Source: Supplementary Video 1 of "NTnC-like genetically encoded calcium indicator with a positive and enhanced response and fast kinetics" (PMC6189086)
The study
The authors build YTnC by inserting a troponin C calcium-binding domain into the fluorescent protein EYFP, and test it as purified protein, in cultured cells and in the mouse brain, against other indicators.

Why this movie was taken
It is part of the in vivo two-photon test. Neurons in layer 2/3 of the primary visual cortex (V1) of a head-fixed C57BL/6 mouse, anaesthetised according to the main text (one section heading says awake), express YTnC from a viral vector (rAAV, CAG promoter). Imaging was about 3 months after infection, with 960 nm excitation. Green is YTnC, designed to brighten when calcium rises. The mouse is shown black-white gratings drifting in eight directions; a blue mark shows the stimulus and a dark arrow its direction. Single field of view; yellow circles numbered 1 and 2 mark neurons chosen by the authors. Scale bar 30 µm; the printed clock runs from 0 to about 2 min 39 s.

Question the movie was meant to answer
Does YTnC fluorescence in cortical neurons change over time, in which cells, and is there any relation to the visual stimulus?

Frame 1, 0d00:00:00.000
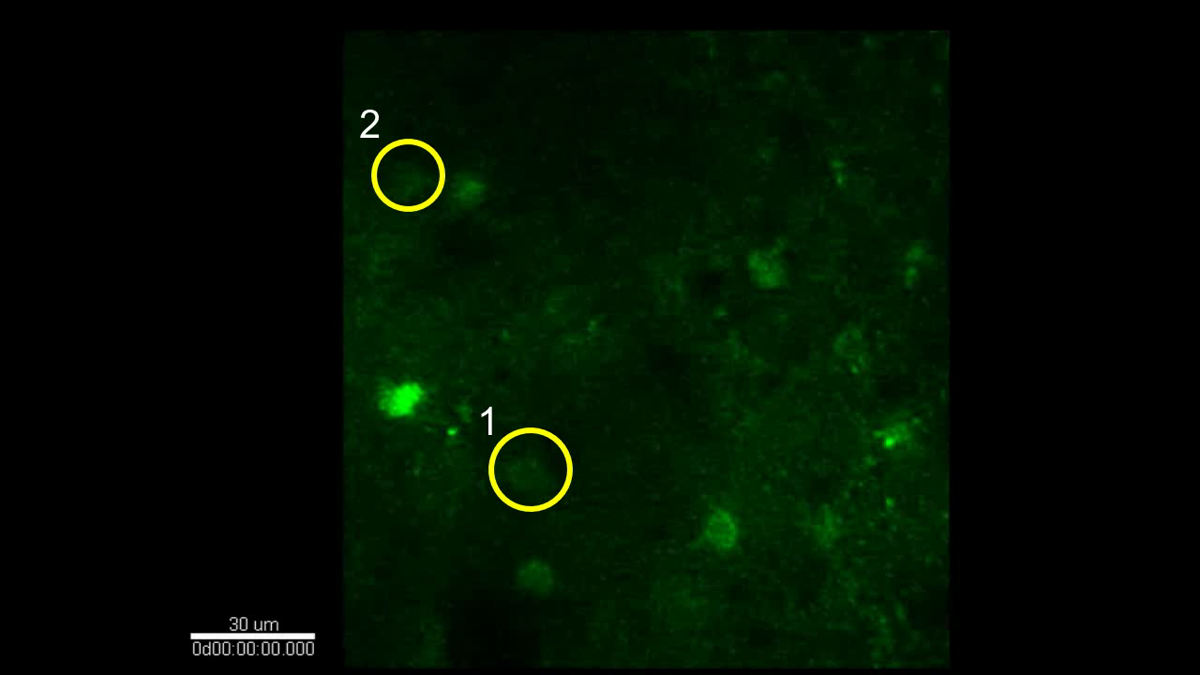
Layer 2/3 neurons of mouse V1 receive visual input largely relayed through layer 4, and also from neighbouring and higher cortical areas. When a neuron spikes, voltage-gated channels let calcium into its soma and dendrites; pumps and exchangers then clear it, so each burst leaves a transient lasting longer than the spikes. In YTnC, calcium binding to the troponin C domain changes the chromophore's surroundings and brightens the EYFP part. In other mouse V1 recordings, layer 2/3 cells fire sparsely, and cells preferring different grating directions lie intermingled. The gratings therefore test whether YTnC reports such selective firing in single cells.

At the start no stimulus mark is shown, so this frame samples the tissue without a displayed grating. Neurons 1 and 2 barely rise above the surrounding neuropil, consistent with low resting calcium, though weak expression would look similar. A handful of other somata are moderately bright, and fine puncta between them are probably dendrites and axons cut by the optical plane. One soma to the left of neuron 1 is far brighter; it could be active, expressing heavily after three months, or unhealthy with raised calcium. Only change over time can separate activity from expression level.

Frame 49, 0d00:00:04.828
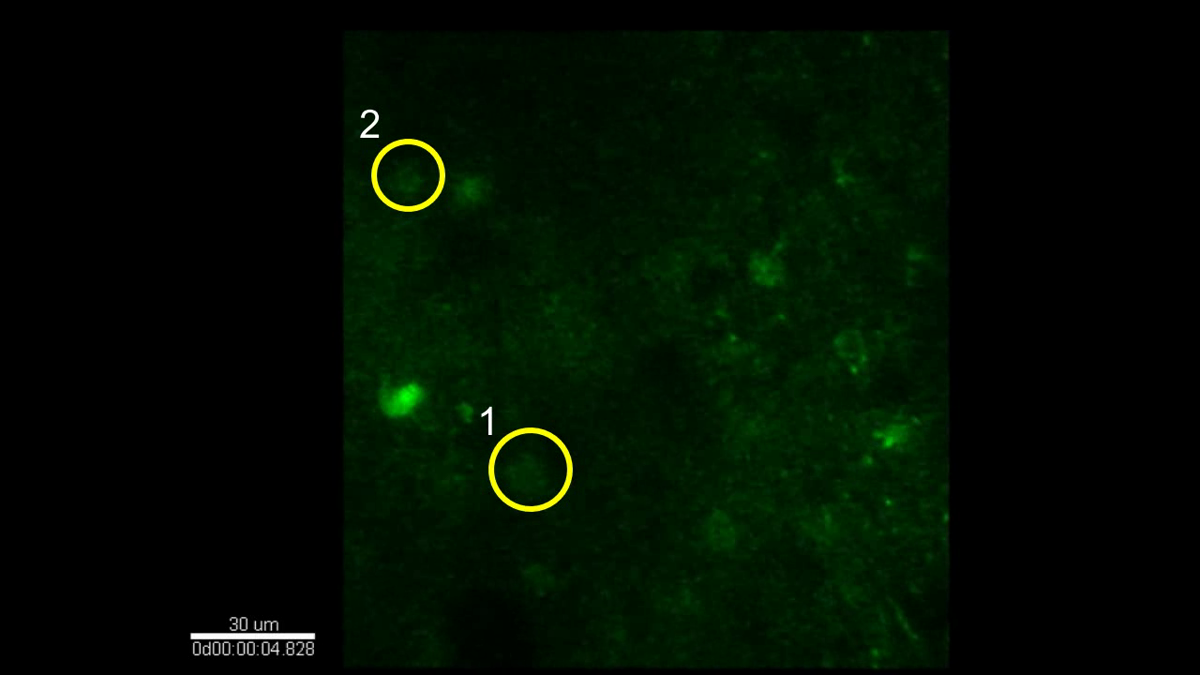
Two unmarked neurons, one below neuron 1 and one further to its right, probably began the movie with raised calcium and are now clearing it. The right-hand soma holds its brightness for about 1.6 s, drops clearly by 2.4 s and stays dim; the lower one fades more gradually. Pumps and exchangers would lower cytosolic calcium, letting it leave the troponin C domain so that YTnC dims. No grating is marked, so this would be the tail of spontaneous or earlier activity.

A small shift in focal depth could contribute: a punctum beside neuron 1 disappears while a thin neurite appears near the lower right edge. But the dimmed right-hand soma keeps its outline, and the soma beside neuron 2 barely changes, which argues against uniform bleaching.

Neurons 1 and 2 show no transient. The brightest soma stays bright throughout, making a single brief calcium transient less likely there, but not distinguishing heavy expression from persistently raised calcium.

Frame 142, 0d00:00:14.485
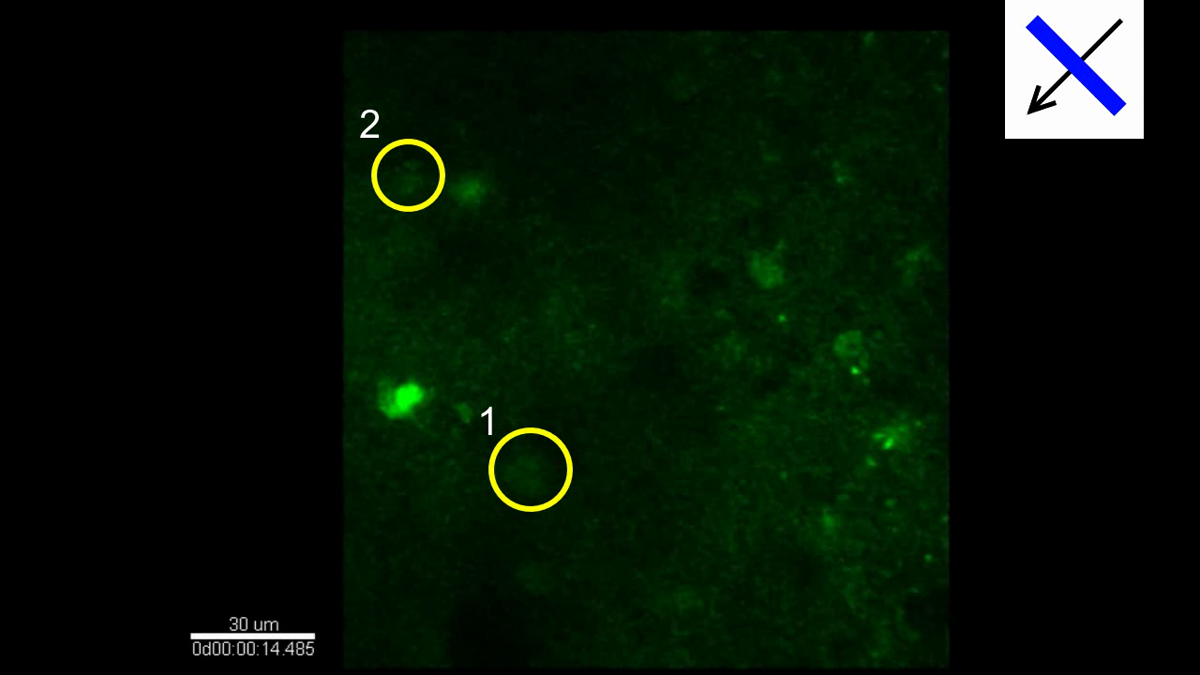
The first marked grating, drifting obliquely down and to the left, has not evoked an obvious calcium transient in neurons 1 or 2. About 4 s after it appears, at about 10 s, both cells stay near the neuropil level. This direction may simply drive them too weakly to spike, although a few spikes could go undetected.

The neuropil does change: it brightens by roughly a sixth within about a second of the mark appearing and then partly settles. Dendrites and axons of many neurons may be taking up calcium together; in other mouse V1 recordings, layer 2/3 neuropil responds to drifting gratings more reliably than single somata (PMC5519560). An unmarked neuron toward the right edge brightens over the same seconds, its cytoplasm forming a ring around a darker nucleus, as expected if spikes admit calcium. However, the brightest soma and the neighbour of neuron 2 recover with it, so shared network drive or a returning focal plane could explain the rise.

The two earlier fading somata do not recover with their neighbours and stay almost lost. That favours calcium clearance in them over focal drift.

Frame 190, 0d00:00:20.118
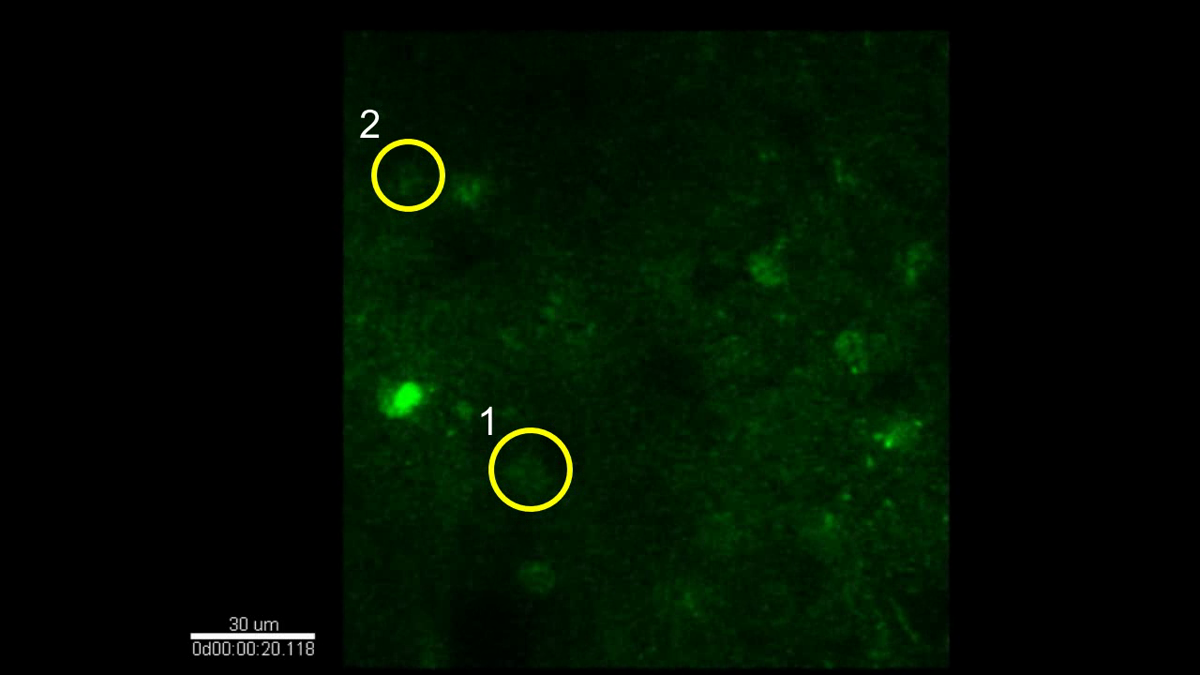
Neurons 1 and 2 complete the first grating without a visible calcium transient: both stay near the neuropil level for the nearly 10 s it is marked, and neither brightens just after the mark disappears. This direction probably recruits too few spikes in them for YTnC to report; silence to one direction does not yet show tuning.

The possible responder toward the right edge keeps its cytoplasmic ring with only small fluctuations and remains visible after the grating, so a stimulus-locked response now looks less likely.

In the first image after the grating ends, the soma below neuron 1 and another at the right edge become clearer, and the neuron to the right of and below neuron 1 begins to reappear as a faint patch. An offset response, release from suppression or spontaneous firing could raise their calcium. Puncta beside other cells vanish at the same time and a thin neurite near the lower right sharpens, so a depth shift may contribute to these first changes.

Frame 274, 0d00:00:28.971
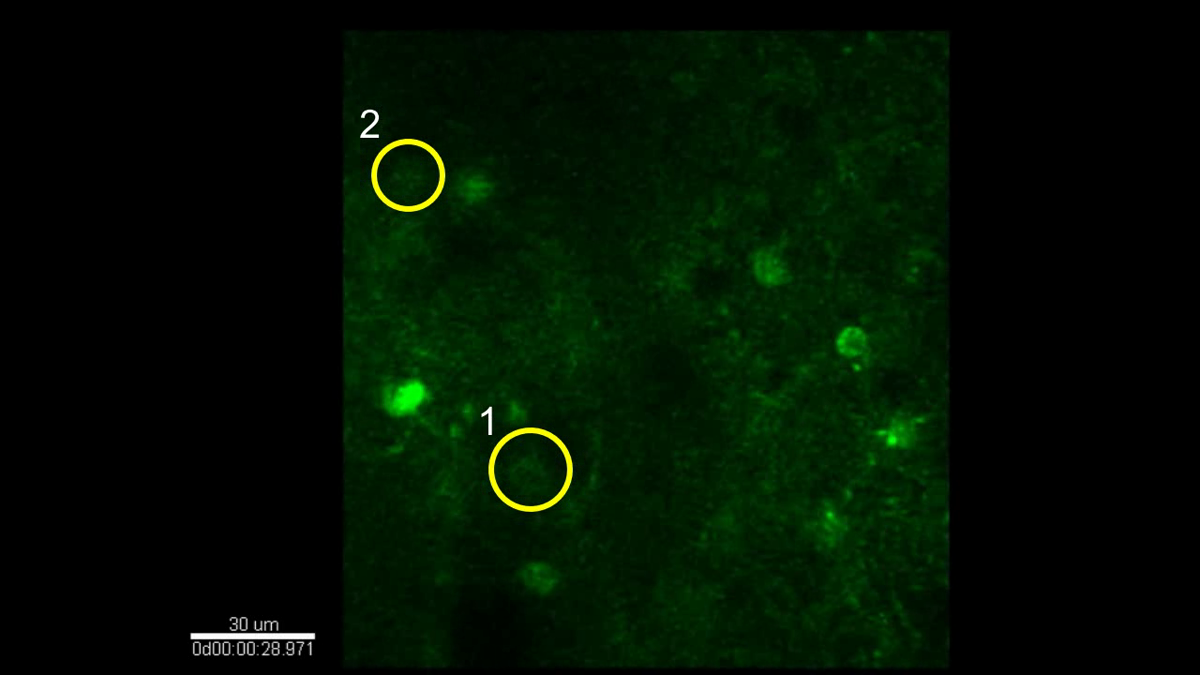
At least two unmarked neurons probably fire a brief burst just after the first grating ends. The soma to the right of and below neuron 1 starts to rise within about a second of the mark disappearing, goes from a faint patch to a distinct cell body by 21.7 s, and another lights up below neuron 2, near the left edge. Both are dimmer by 22.5 s and almost gone by 24.1 s. Fast calcium entry during spikes, then slower clearance and unbinding from YTnC, would give this shape. Several neighbouring somata and the lower-right neurite keep their appearance during the rise, so a depth shift explains it poorly. The prompt start makes an offset response as plausible as spontaneous firing. The right-hand soma is the one that faded early in the movie, also with no grating marked.

The ringed neuron near the right edge almost vanishes at 24.1 s, then returns brighter and sharper, perhaps from firing. However, puncta and neuropil elsewhere also change, so tissue movement probably contributes. Neurons 1 and 2 still show no transient.

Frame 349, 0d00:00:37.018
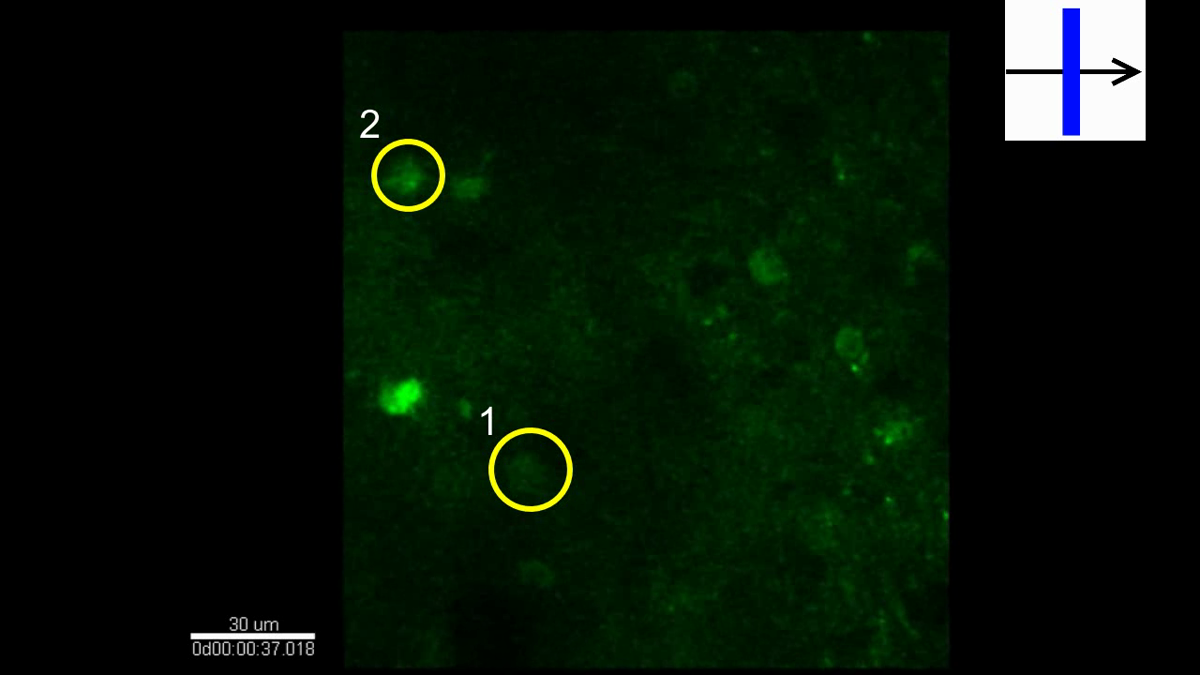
Neuron 2 probably shows its first calcium transient, but late in the second grating, which drifts to the right. It is only slightly above its resting level at 35.4 s, rises at 36.2 s and stands out by 37.0 s, about 7 s after the mark appeared. That is slow for a direct response to motion onset, so delayed recruitment or spontaneous firing are both possible. The neighbouring soma does not brighten with it, favouring calcium entry in this cell, although new puncta and a faint ring elsewhere show some depth change.

An unmarked cell near the right edge probably fires two separate bursts during the same grating. It flares at 30.6 s, within about a second of onset, falls back by 32.2 s, flares to a similar height at 33.8 s and fades again by 35.4 s, while the ringed neuron below it changes much less. Spikes that stop and restart, with calcium cleared between them, would give this pattern. It may be driven by this direction, but a weaker rise just before the grating means it also changes without it.

Neuron 1 stays quiet. The soma below it and the ringed neuron dim late, through calcium clearance or tissue movement. One trial cannot establish tuning.

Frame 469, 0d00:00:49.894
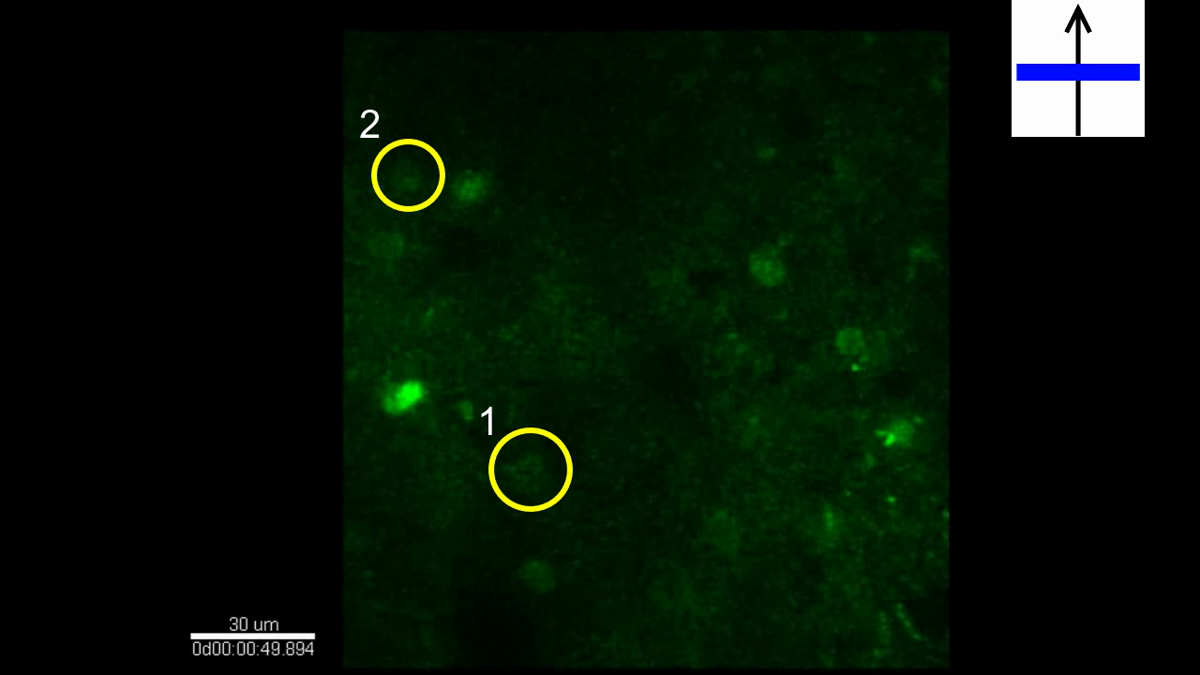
Neuron 2's calcium has returned to near baseline: its soma nearly merges with the neuropil by 39.4 s, while the rightward grating is still marked. Spiking probably stopped and calcium was pumped out, letting YTnC dim within about 2.4 s. A brief burst fits better than firing sustained by the grating, although depth change may speed the apparent loss. Neuron 1 brightens slightly at 37.8-38.6 s, too weakly to call a transient.

The unmarked neuron at the right edge flares again, less strongly, by 43.5 s, about 3 s after the mark has gone, and dims by 47.5 s. The ringed cell beside it changes little during this rise, favouring calcium entry. Firing outside the grating weakens the case that its earlier flares were visual responses.

The neuron to the right of and below neuron 1 shows another clear transient with no grating marked. It emerges at 46.7 s, peaks at 48.3 s and is already much dimmer at 49.9 s, as the upward grating appears, so that stimulus did not start it. Coming about 8 s after the last offset, it looks more like spontaneous firing than an offset response. A soma below neuron 2 also becomes visible by 49.9 s, but the ringed cell's blurred outline then suggests tissue movement.

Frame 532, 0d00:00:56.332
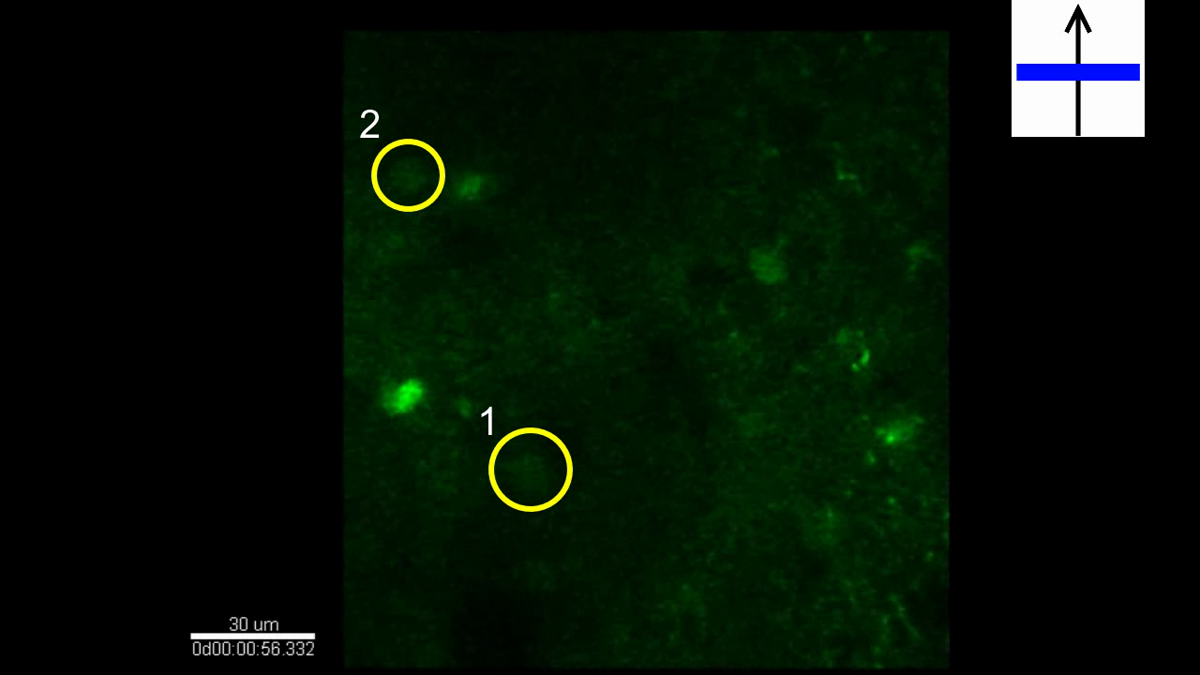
Several unmarked neurons probably clear calcium while the upward grating continues, so this direction produces no sustained firing that YTnC can resolve. The faint soma to the right of and below neuron 1 and the one below neuron 2 are nearly lost within 0.8 s; the soma below neuron 1 fades over about 2-3 s. The neighbour of neuron 2 stays visible, which argues against a uniform loss of signal.

Tissue movement also contributes. The ringed cell's smooth cytoplasm breaks into a crescent and puncta by 55.5-56.3 s, and new puncta appear above it, as if the optical plane now cuts another part of the tissue. A second ring beside it is clear only around 50.7 s; a short calcium transient or this movement could explain it.

Neurons 1 and 2 remain near neuropil level through at least 6.4 s of this grating. The right-edge neuron that flared earlier stays visible without a new flare.

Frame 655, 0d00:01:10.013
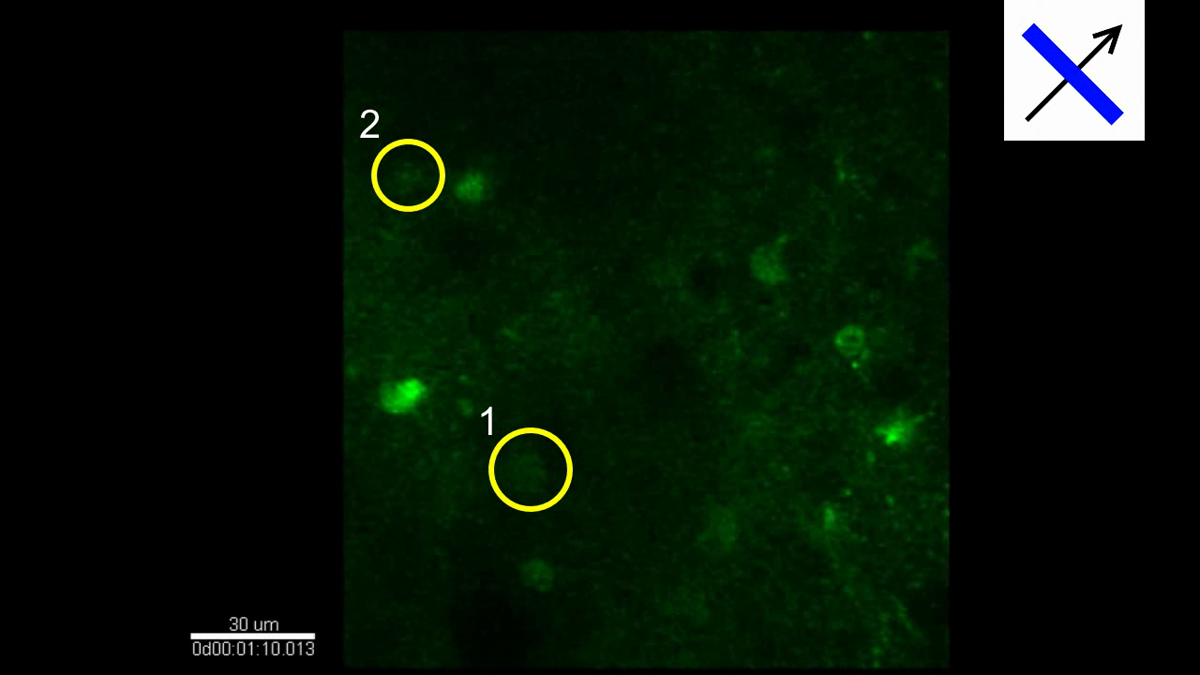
The unmarked right-edge neuron flares again between gratings, but this time the tissue moves with it. It is dim at 62.8 s, bright at 65.2 s, about 5 s after the upward grating's mark has gone, and back to a weak signal by 67.6 s. The ringed soma more than doubles over the same 2 s, puncta and the lower-right neurites brighten, and the cells shift together by about 2 µm. Movement or shared activity therefore contributes. The right-edge cell still falls back while the ringed cell stays bright, so some calcium entry in it remains probable.

The neuron to the right of and below neuron 1 gives clearer evidence of firing. It rises weakly from 60.4 to 62.0 s, just after the upward grating ends, then becomes a distinct cell body at 68.4-69.2 s, at the end of the blank interval, and is dimmer at 70.0 s, less than a second after the new grating appears. Calcium entry during a burst and prompt clearance would explain this. Once more it is active when no grating is marked.

The ringed cell regains its outline by 58.7 s as the soma below neuron 1 reappears, which fits a shifting optical plane. Neurons 1 and 2 show no transient. The new grating drifts up and to the right.

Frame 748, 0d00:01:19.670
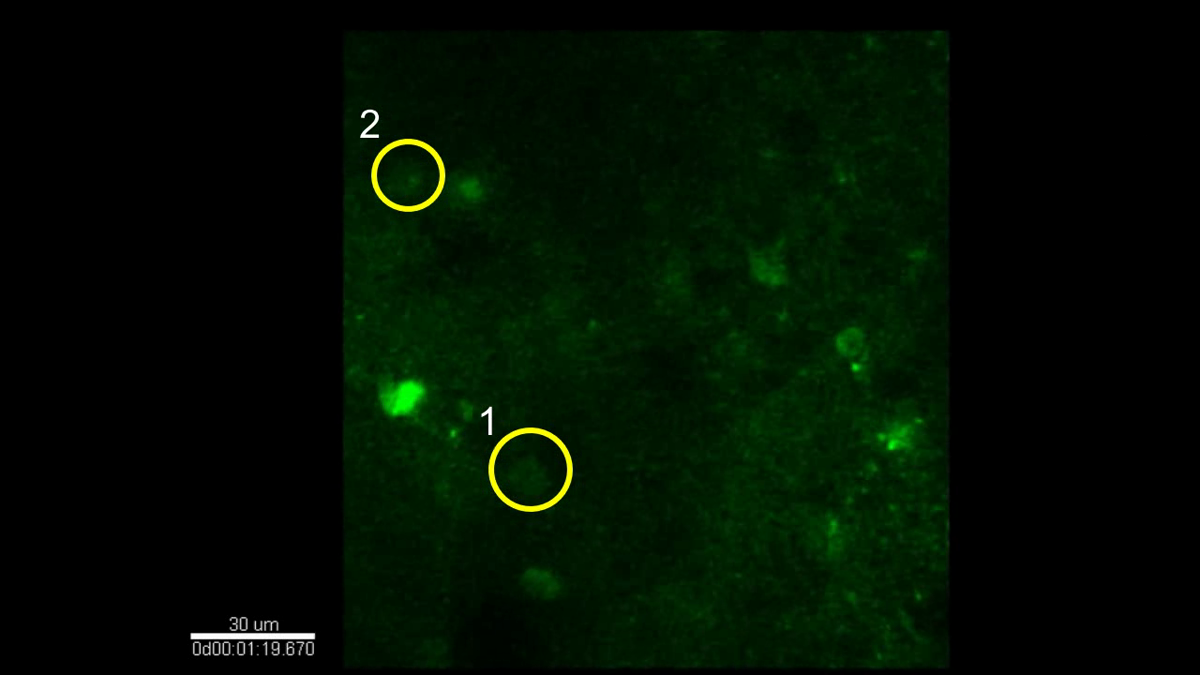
Neurons 1 and 2 show no clear calcium transient during the up-and-right grating, which stays marked for at least 8 s. Probably few or no spikes were recruited in them by this direction. Faint traces inside both circles after the mark disappears are too weak to call an offset response.

Tissue movement probably explains most of the changes elsewhere. The ringed cell, the soma below neuron 1 and, less strongly, the neighbour of neuron 2 fade over about 3-5 s, then recover by 78.1 s, when several cells are also displaced together. The soma below neuron 1 returns with a different outline, as if cut at another level. A shared drop and rise in network activity could contribute, but would not displace the cells. This weakens my earlier reading of that soma's fading under the upward grating as calcium clearance.

The right-edge neuron that flared between gratings stays weak, so this direction does not visibly drive it either.

